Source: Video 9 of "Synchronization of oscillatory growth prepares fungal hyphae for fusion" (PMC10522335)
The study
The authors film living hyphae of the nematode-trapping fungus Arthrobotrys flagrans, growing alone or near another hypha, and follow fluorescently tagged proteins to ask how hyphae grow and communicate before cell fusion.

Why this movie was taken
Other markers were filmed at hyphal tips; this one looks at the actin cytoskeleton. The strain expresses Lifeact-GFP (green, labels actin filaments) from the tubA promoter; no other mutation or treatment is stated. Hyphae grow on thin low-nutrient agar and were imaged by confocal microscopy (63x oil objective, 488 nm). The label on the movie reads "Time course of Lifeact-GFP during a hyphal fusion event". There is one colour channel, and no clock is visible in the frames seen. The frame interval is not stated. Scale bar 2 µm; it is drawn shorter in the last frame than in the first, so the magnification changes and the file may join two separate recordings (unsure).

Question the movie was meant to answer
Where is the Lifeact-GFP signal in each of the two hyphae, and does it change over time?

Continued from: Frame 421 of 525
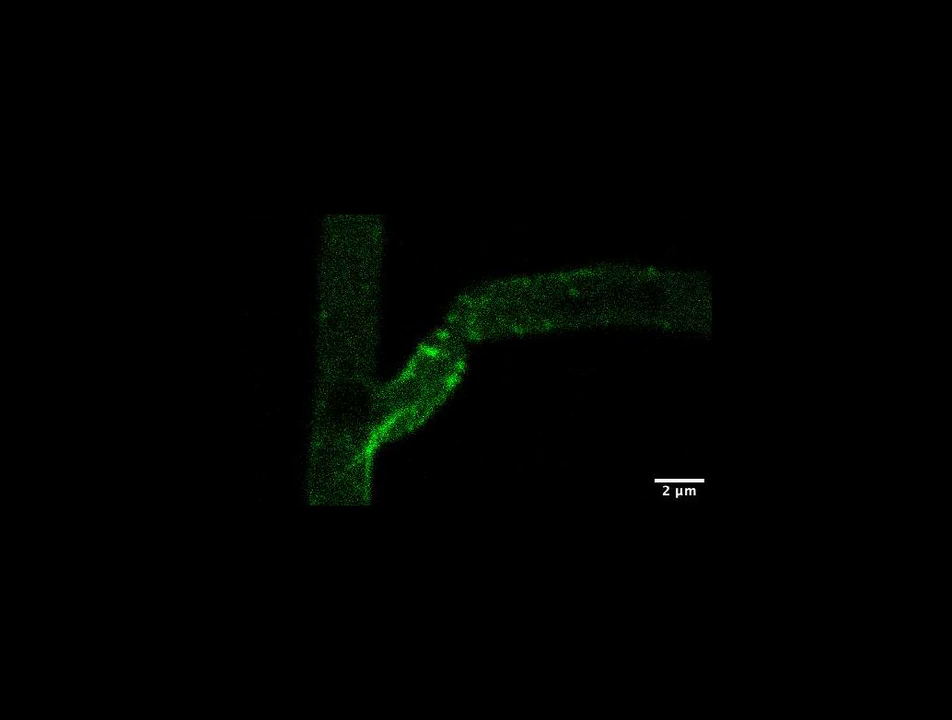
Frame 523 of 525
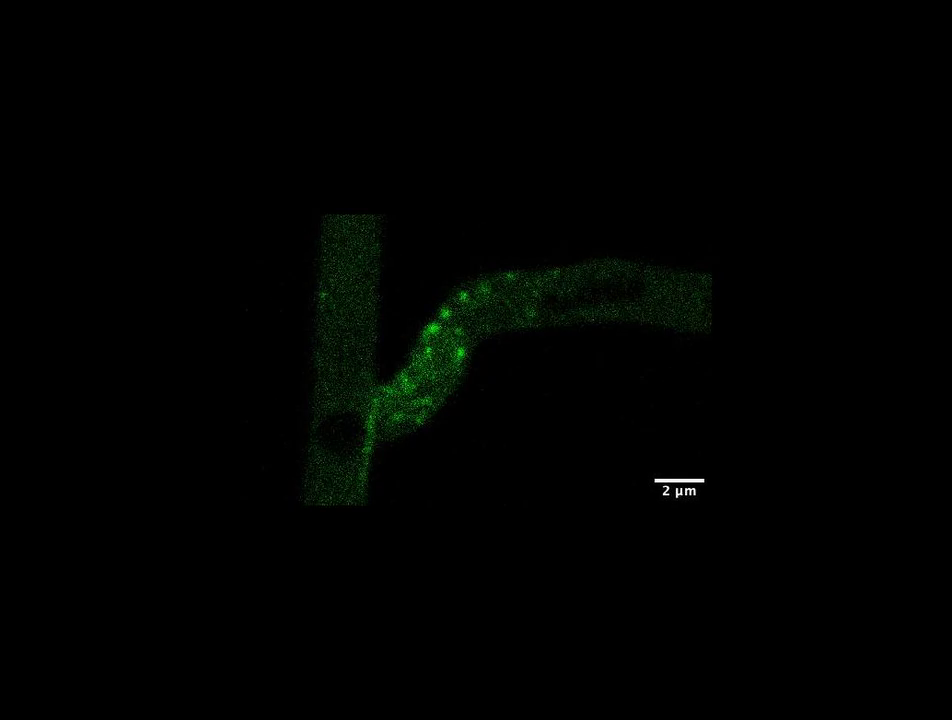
The joined hyphae have moved from first contact to building a broad junction, with actin still turning over on both sides. The notch between the tips fills in until their flanks form one nearly continuous outline, and the narrowest part of the junction widens from about 1.5 to 2.2 µm, so the contact has enlarged and the walls have probably adhered.

The facing hypha first gathers bright patches beside the contact, near frame 444, while the bulge is between build-ups. The bulge packs actin into its front half, reaching a weaker maximum near frame 466, then spreads it back as patches and strands. A bright focus briefly gathers at the contact and disperses. A long cable then runs from the neck toward the junction and gives way to patches lining both flanks across it. Cables could deliver wall-remodelling enzymes and patches recycle membrane, but no cargo is labelled.

After that weak exchange the swings flatten, and no clear alternation remains; the facing side carries mainly cortical patches. Across the movie, the bulge's actin pulses about every 70 frames, with weaker facing maxima falling between its own, so the alternation is graded rather than on and off.

The continuous outline fits fusion, but no pore is resolved and shared Lifeact-GFP would hide mixing, so cytoplasmic continuity remains unproven.

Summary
Two *A. flagrans* hyphae grow toward each other, touch and build a joint, continually remodelling filamentous actin near both tips. In other filamentous fungi, actin cables carry secretory vesicles to the apex and patches mark endocytosis, so these rearrangements probably pace membrane and wall delivery, though no cargo is labelled.

At first, about 6.4 µm apart, the short side bulge and the facing tip both hold actin (frame 1, probably a still). Both then elongate at a slow, nearly steady pace, the facing tip about 3.9 µm and the bulge about 2.6 µm by frame 376, slowing just before contact. The gap is about 4.8 µm at frame 103, 2.8 µm at 211 and 0.9 µm at 327. The bulge steers obliquely and the partner bends late. The tips touch at about frames 384–391, and the junction widens to about 2.2 µm. By frame 523 the outline is nearly continuous and patches line both flanks. Cytoplasmic fusion is not demonstrated. With no clock, times are frame numbers only; each recorded image lasts about 3.7 of them.

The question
Lifeact-GFP lies in both hyphae as apical foci, cortical patches and cables, and it changes rhythmically. The bulge's signal roughly doubles in repeated bouts that peak near frames 57, 125, 200, 270, 342, 406 and, more weakly, 466. The facing apex has smaller maxima near 87, 159, 234, 300, 369 and 444, one between each pair of bulge bouts. Before contact the two signals are moderately anticorrelated (r about −0.4). Actin therefore tends to alternate between the tips, strongly in the bulge and weakly in its partner. The alternation is graded: neither tip switches off and both were bright at the start. The facing rhythm weakens when its own shaft signal is used as a reference, so its strength is less certain than its timing. It fades after contact.

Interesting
1. The bulge's bouts recur about every 70 frames from early on, when the tips are still more than 5 µm apart. This could be a cell's own oscillator coupled to its partner's. In *Neurospora* germlings, MAK-2 and SO alternate at interacting tips [PMC4238974], and EOP-1 also oscillates in isolated cells [PMC13075794]. Confident in the bulge rhythm, moderately in the alternation, not in its cause; focus drift could contribute. Test: measure both tips in z-stacks with known timing, in solitary hyphae and in signalling mutants, alongside a calcium reporter.

2. A cable along the trunk flank repeatedly runs into the bulge's neck (frames 85–103, 115, 140, 200–215 and 414–425). It could be a preferred supply route. Moderately confident it recurs; its function is a guess. Lifeact can itself make cables less dynamic, as in *A. nidulans* [PMC4860496]. Test: image labelled vesicles or myosin-5 with another actin marker, and cut the cable by laser.

3. A rounded Lifeact-excluding zone settles in the trunk beside the neck by about frame 200 and stays there to the end, and an elongated one lies in the partner late in the movie. They could be nuclei or vacuoles, perhaps positioned near the junction. The study's R-GECO fusion movie shows similar dark zones in hyphae, so the exclusion is not specific to actin. Confident of exclusion, unsure of identity. Test: add nuclear and vacuolar markers; differently labelled partners would also show when cytoplasm mixes.

